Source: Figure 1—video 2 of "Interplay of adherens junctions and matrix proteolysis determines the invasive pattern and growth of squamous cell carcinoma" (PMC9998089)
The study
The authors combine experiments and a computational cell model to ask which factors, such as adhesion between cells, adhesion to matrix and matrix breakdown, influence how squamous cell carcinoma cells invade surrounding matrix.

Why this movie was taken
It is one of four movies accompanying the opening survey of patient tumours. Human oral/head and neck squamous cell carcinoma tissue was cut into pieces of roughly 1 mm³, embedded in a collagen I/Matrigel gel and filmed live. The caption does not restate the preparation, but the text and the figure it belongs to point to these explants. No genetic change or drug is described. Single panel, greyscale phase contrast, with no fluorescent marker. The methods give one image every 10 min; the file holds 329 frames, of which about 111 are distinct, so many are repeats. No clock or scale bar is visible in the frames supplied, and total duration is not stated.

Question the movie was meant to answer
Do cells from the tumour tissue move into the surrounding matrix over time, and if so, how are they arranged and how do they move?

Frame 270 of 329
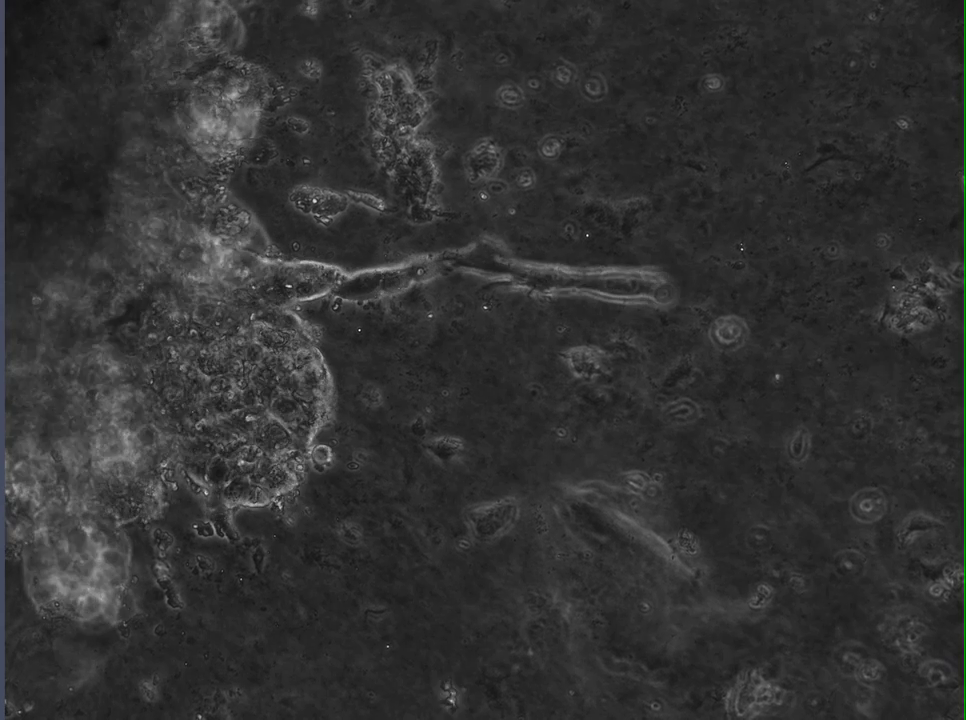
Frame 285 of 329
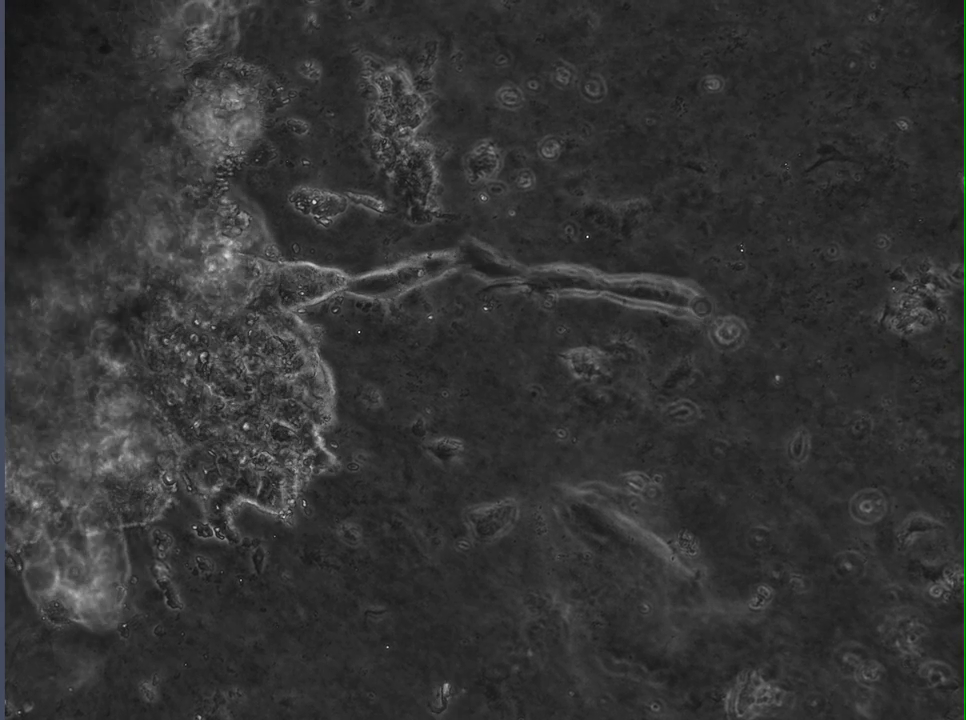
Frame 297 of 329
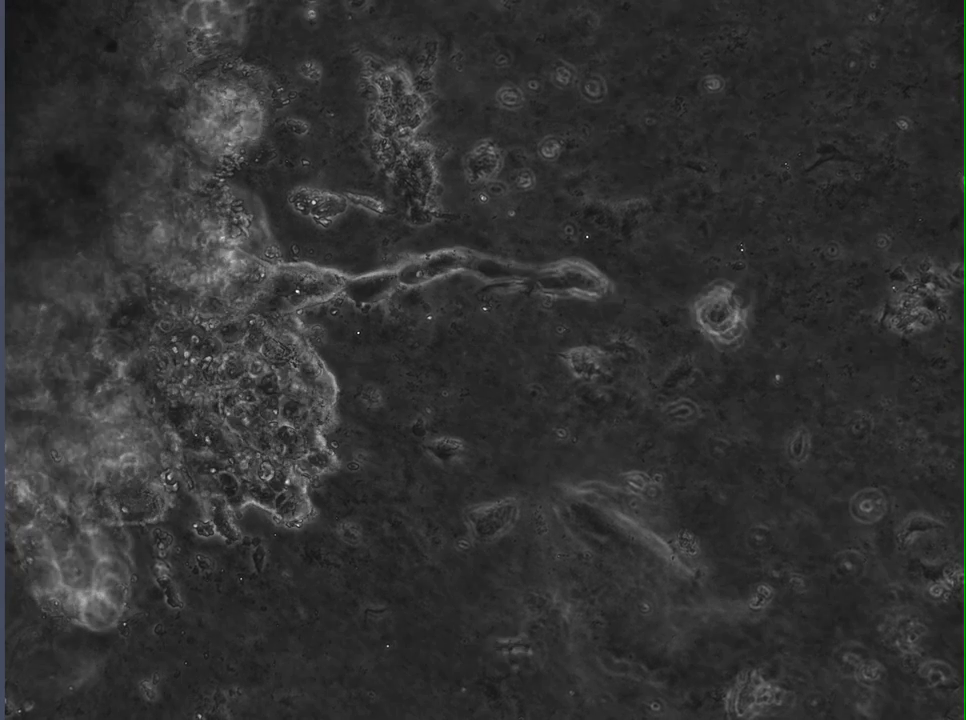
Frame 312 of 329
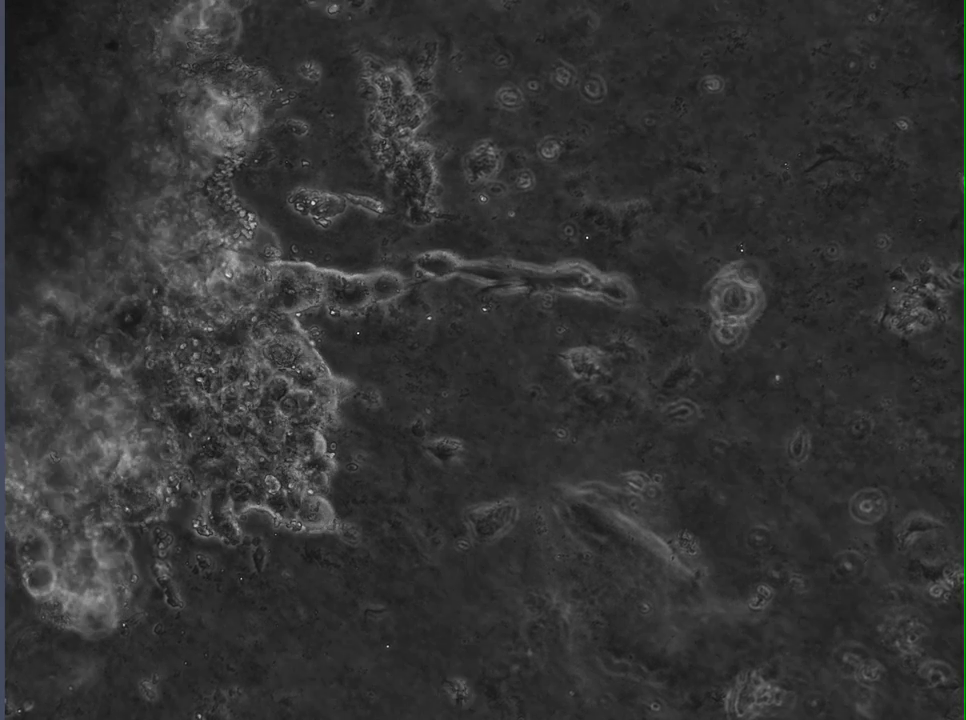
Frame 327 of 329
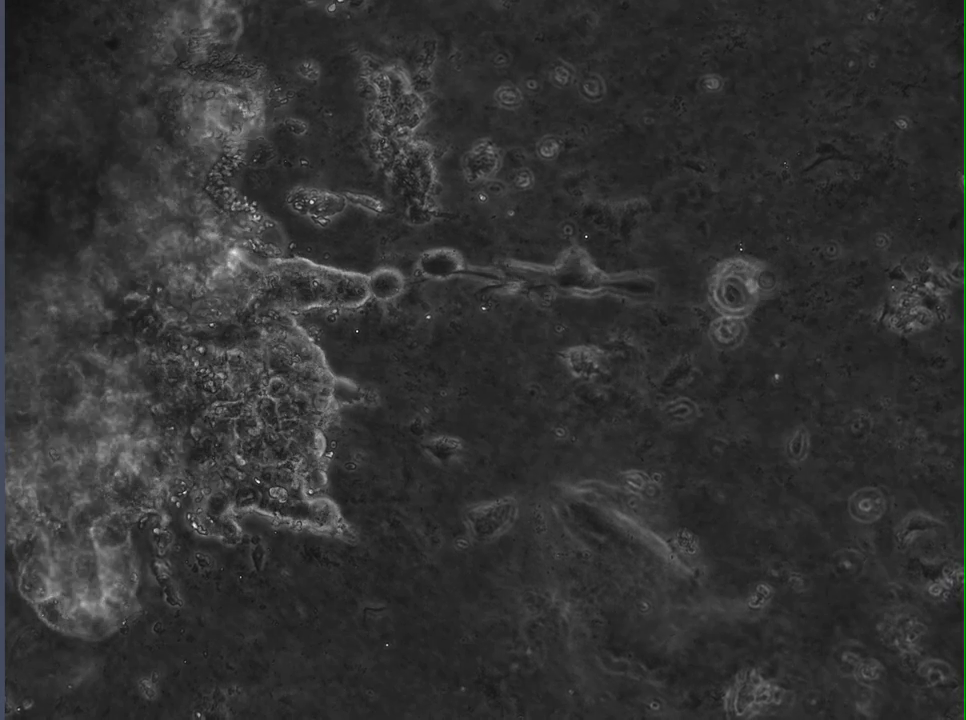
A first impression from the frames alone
After the strand breaks, the leading segment collapses forward while the rear column hardly recoils. Seen: at frame 289 the strand is continuous and its tip reaches a stationary round body. By frame 297 the long distal segment is a compact mass at that contact site, and the column behind ends in a blunt tip that has barely withdrawn. Established: a tensed cell cord recoils toward its stronger anchorage when cut. Inference: grip was concentrated at the extreme front, the distal shaft was held taut with little lateral adhesion, and the rear column was gripped along its length or was not tensed. This works as a natural ablation experiment and suggests that front traction can outgrow junction strength. Death of a linking cell or active rear retraction remain possible.

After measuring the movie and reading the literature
Tumour-cell strand snaps and nearby gel slips back
In one filmed break, the front piece of a thin strand of human tumour cells balled up forwards within one image interval while the gel beside the remaining strand slipped back by about half a pixel, as expected if the strand had been stretched and was holding the gel along its sides.

Three things limit this report. It rests on one break in one strand. The order of events inside a single 10 min interval cannot be resolved. And one of the tests, a scan across all gel bins, did not single out the break (rank 22 of 109).

A thin strand of cells leaves a human squamous carcinoma explant, reaches a stationary round object, and loses its front piece. The first reader proposed that the front collapsed forwards while the rear hardly recoiled.

The break is real. The strand is joined at frame 294 and parted at 297, consecutive distinct images. A constriction had tightened and moved forward over the three intervals before. The front piece, about 95 px long, became a rounded mass about 50 px wide whose rear edge lay about 65 px further forward. The explant changed no more than usual, so there is no sign of missing film.

The statement about the rear needs correcting. The stump withdrew only about 20 px and later re-advanced, but the gel beside it moved. I first measured this with six landmarks picked after seeing them move, which is biased. Choosing landmarks by position alone, 10 of 12 beside the column moved back by more than 0.2 px and 2 moved forward. Their contrast with the remaining landmarks was -0.47 px, the most negative of 109 intervals, against a spread of 0.075 px. Landmarks ahead moved slightly forwards. In the same interval the column nearest the explant changed more than at any other time, and its straight edge bowed. Against this, the gel was already drifting sideways before the break.

What is seen is necking, separation, forward collapse and a local backward step of the gel. That the strand was tense and its followers gripped the gel is inferred, and favours one of the reader's options, grip along the column, over the other, absence of tension. Grip confined to the tip and traction exceeding junction strength are untested. Active retraction by the leader, or a backward pull from the proximal column, may account for part or all of it.

No other single-file strand was available; one tethered pair in video 1 parted gradually. The source paper's 960 min panel shows this strand intact, and its text and model treat fragmentation only generally. The nearest opened paper, PMC12410839, already describes front cells leaving squamous strands in microchannels. What remains is one explant event tying a break to gel movement along the followers.

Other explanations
Percentages are for each as a contributor and can overlap.
1. Active leader-tail retraction or rounding after junction loss (45%). For: the front balls up and stays round. Against as the sole cause: does not itself explain the gel step and slackening 100-200 px behind. Cause untested.
2. Backward pull or contraction by the proximal column breaks the strand or produces the gel step (25%). For: the gel step is backward and that region changes most in the same interval. Against: no backward gel motion (dx) in the preceding three intervals while the distal neck tightened. Order untested.
3. Contact with the round body triggers rounding (20%). For: contact from about 288, break by 297. One event cannot separate this from coincidence.
4. Mitotic rounding (10%). For: abrupt rounding. Against: necking came first, no division seen to the end; the movie may end too soon.
5. Death of the leader or a linking cell (10%). No visible sign before the break; no marker to test it.
6. Splice, lost frames, drift, focus or compression (under 10%). Explant change is ordinary and far-landmark drift was subtracted; compression effects on sub-pixel shifts were not tested.

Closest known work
NEAREST, PMC12410839 (opened): A431 squamous carcinoma cells leaving invading strands in microchannels, mostly as single cells. Same: loss of front cells from a squamous strand. Differs: rigid channels, cell line, rupture statistics and a model driven by motility rather than strain; the passages read report no recoil or gel movement.
PMC4499882 (opened): cohorts in 3D collagen pull on the matrix at the front, with phases of release and retraction. Same: pulling and release. Differs: bead tracking; the passages read report no strand breakage.
LEFT AS NEW: one patient-explant event in which a spontaneous break coincides with backward gel movement along the followers.
Abstracts only: PMC10760762 (leader traction), PMC9184589 (CD44 and cluster detachment), PMC3367809 (chain-migration model), PMC4872764 (elongated mitosis in 3D collagen).

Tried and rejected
Automatic neck width was too noisy. Template tracking of the tip sphere scored about 0.5 after 285 and was dropped for positions read by eye. The hand-picked six-landmark group is superseded by position-only selection. The bin scan gave rank 22 and did not support the claim. One landmark, (668,309), overlapped the strand before the break and was removed in a check. An apparent early break (frames 1-54) is the tip withdrawing from and re-contacting a free sphere, not a rupture. Micrometres are not relied on: the printed bar implies about 1.3 micrometres per pixel by rough matching, making cells look unusually large. Cells in the front piece could not be counted.

